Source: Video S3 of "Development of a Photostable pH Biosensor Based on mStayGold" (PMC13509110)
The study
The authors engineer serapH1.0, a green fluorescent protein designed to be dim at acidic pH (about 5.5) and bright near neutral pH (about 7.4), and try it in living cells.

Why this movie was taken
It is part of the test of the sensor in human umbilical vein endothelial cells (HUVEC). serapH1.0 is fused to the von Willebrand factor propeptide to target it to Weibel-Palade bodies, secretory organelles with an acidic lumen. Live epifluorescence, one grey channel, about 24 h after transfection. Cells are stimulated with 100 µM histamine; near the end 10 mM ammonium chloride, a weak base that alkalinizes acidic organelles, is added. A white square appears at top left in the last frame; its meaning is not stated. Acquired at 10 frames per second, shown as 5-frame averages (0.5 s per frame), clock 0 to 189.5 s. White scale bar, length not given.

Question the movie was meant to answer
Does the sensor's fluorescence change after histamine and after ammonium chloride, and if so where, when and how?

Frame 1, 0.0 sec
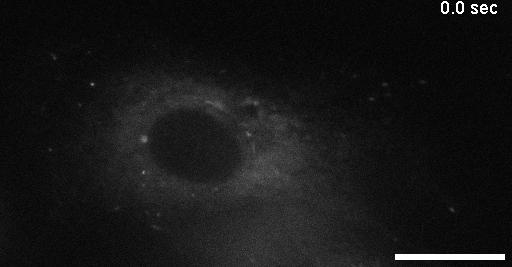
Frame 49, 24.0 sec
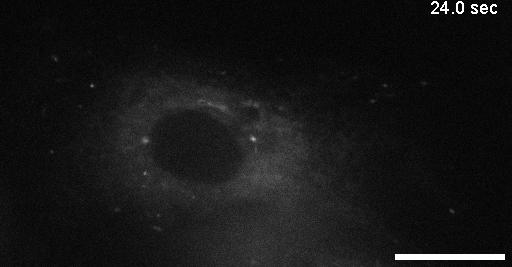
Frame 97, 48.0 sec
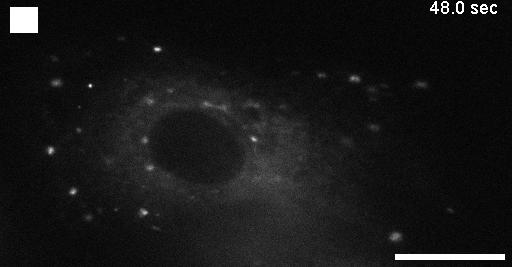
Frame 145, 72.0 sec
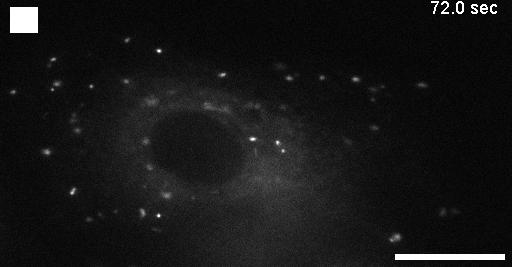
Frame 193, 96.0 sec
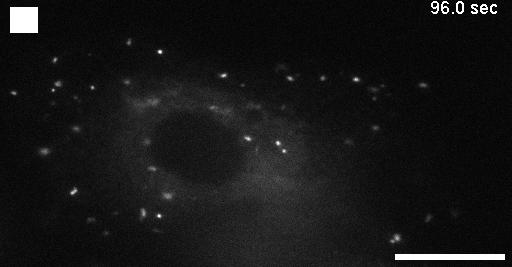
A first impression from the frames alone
Individual closed granules can be followed dimly from before histamine until ammonium, giving a per-granule acid baseline. Seen: faint forms of matching shape occupy nearly the same places during the first 40 s as organelles that become bright at 155-156 s, including the curved outline at the left and the short rod below the nucleus. Inference: at least some ammonium-responsive granules were present from the start, were not completely dark at resting pH, hardly moved for about 150 s and ignored histamine while neighbours opened. This allows fold change and fate to be read for each granule, and lets one ask whether resting brightness predicts responsiveness.

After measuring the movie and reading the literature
Some closed storage granules glow faintly before ammonium
In one cell, 14 of 32 storage granules that light up when ammonium removes their acidity could be traced back as faint spots to the start of the recording, but this was rare in two other cells and resting glow did not clearly predict which granules opened.

What counts against the wider claim comes first. Only 14 of 32 closed granules in this cell can be traced above background to the start, 3 of those tracks may have hopped to neighbours, and only 8 of 14 hold their brightness within 25% to the end. In the two other cells the counts are 2 of 21 and 3 of 16, near the 5% that background gives. Resting brightness does not clearly predict fate in any of the three. Main Figure 5 could not be opened.

Weibel-Palade bodies keep their cargo at acid pH, so a sensor that dims in acid should make closed granules faint, not necessarily invisible. The first reader saw faint rods early that resemble bright rods after ammonium. They are very probably the same objects. After drift correction, all four named marks match their later shape in the first 38 frames better than any of 60 random places; a late smear fails the same test, as it should. Each is about as bright just before ammonium as at the start, then rises at least 8 to 22 fold; saturation makes these lower bounds. The streak beside the nucleus matches less well mid-clip, and the curved rod bends and moves about 4 pixels.

Around histamine, the 14 traceable granules changed little: median ratio 1.04, 12 of 14 within 25%, while 29 sites opened. So a dim baseline exists for a minority that is brighter or better focused, not for closed granules in general.

Closed granules are slightly brighter at rest than opened ones in this cell (p 0.04), but not relative to their own full brightness (p 0.11), nor in the other cells. Groups of 12 to 32 and clipping leave a modest effect possible.

The explanation is ordinary. With the reported in-cell pKa and slope, about 5% of signal should survive at pH 5.5 (my calculation). The paper already measures fluorescence before and after ammonium in 36 single granules, and notes that occasional rods visible at rest are most likely immature; some of these may be such rods. Propeptide-EGFP granules were earlier numbered before stimulation and followed to fusion (PMC3843139), and ammonium was shown to reveal acid-quenched pHluorin granules (PMC9242466).

Seen: place, shape, a steady dim signal in some granules, and the jump. Untested: pH, the cause of dimness, and whether any briefly opened. What remains is a minor detail of one clip.

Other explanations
1. Coincidental ER texture or noise: rejected for the 4 named (0/60 random places each); about 5% of background tracks pass the tracking test, so 1-2 of the 14 could be chance, and it may explain the 2 of 21 in s001.
2. The visible ones are immature, less acidic granules, as the paper proposes for occasional visible rods: about 0.35 for at least some. Tracked ones have folds of 3-19, many under 10, which fits, but clipping also lowers folds. Cannot be decided here.
3. More sensor or better focus rather than pH: resting and ammonium brightness correlate in this clip (rho 0.54, n 32) but not in s001 (0.17) or s003 (0.09). Open.
4. Non-acidic organelles: exist, e.g. at x150 y141 (38 at rest, 18 after ammonium), but not among those named.
5. Brief opening and resealing: no jump in the named traces, but events shorter than the 0.5 s averaging are not excluded.

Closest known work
Nearest: PMC13509110 (source, opened). Same: a per-granule resting baseline and fold by ammonium, and rods visible at rest. Different: closed granules are not traced from before histamine, and resting brightness is not compared with fate.
PMC3843139 (opened, passages): propeptide-EGFP granules numbered before stimulation and followed to fusion; release probability is the fraction of fluorescent granules that fuse. Different: another sensor, with amperometry.
PMC9242466 (opened, passages): VWF-pHluorin granules not visible at rest, shown by ammonium or bafilomycin; also cites that raising granule pH does not affect regulated VWF secretion. No tracing through a stimulus in the passages read.
PMC3214045 (opened, passages): single-granule fusion imaging; no ammonium baseline found.
PMC4169479 (opened, search words gave no match).
Erent et al. 2007, cited for the assay, was not found in the search and not read.
Left as new: only a count of how many closed granules are traceable in these clips, and a null result on fate.

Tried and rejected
Loose event detector: 158 'openings', mostly flicker and focus jumps; replaced by first event per site with low prior brightness, 29 opened; these were not each checked by eye, and a few (x 420-440, y 217-221) may be one moving object. Loose 2 px backward tracking gave a flat mean (ratio 0.98), but tracks wandered up to 14 px; replaced by 1 px tracking with matched null tracks, which gave fewer granules and larger spread. Only 13 of 69 plateau peaks' early values in a first pass were much above the background by eye; the formal fixed-place test found 14 of 33 closed peaks at p<0.05. Resting brightness predicting fate: not supported. Opening Figure 5 failed.

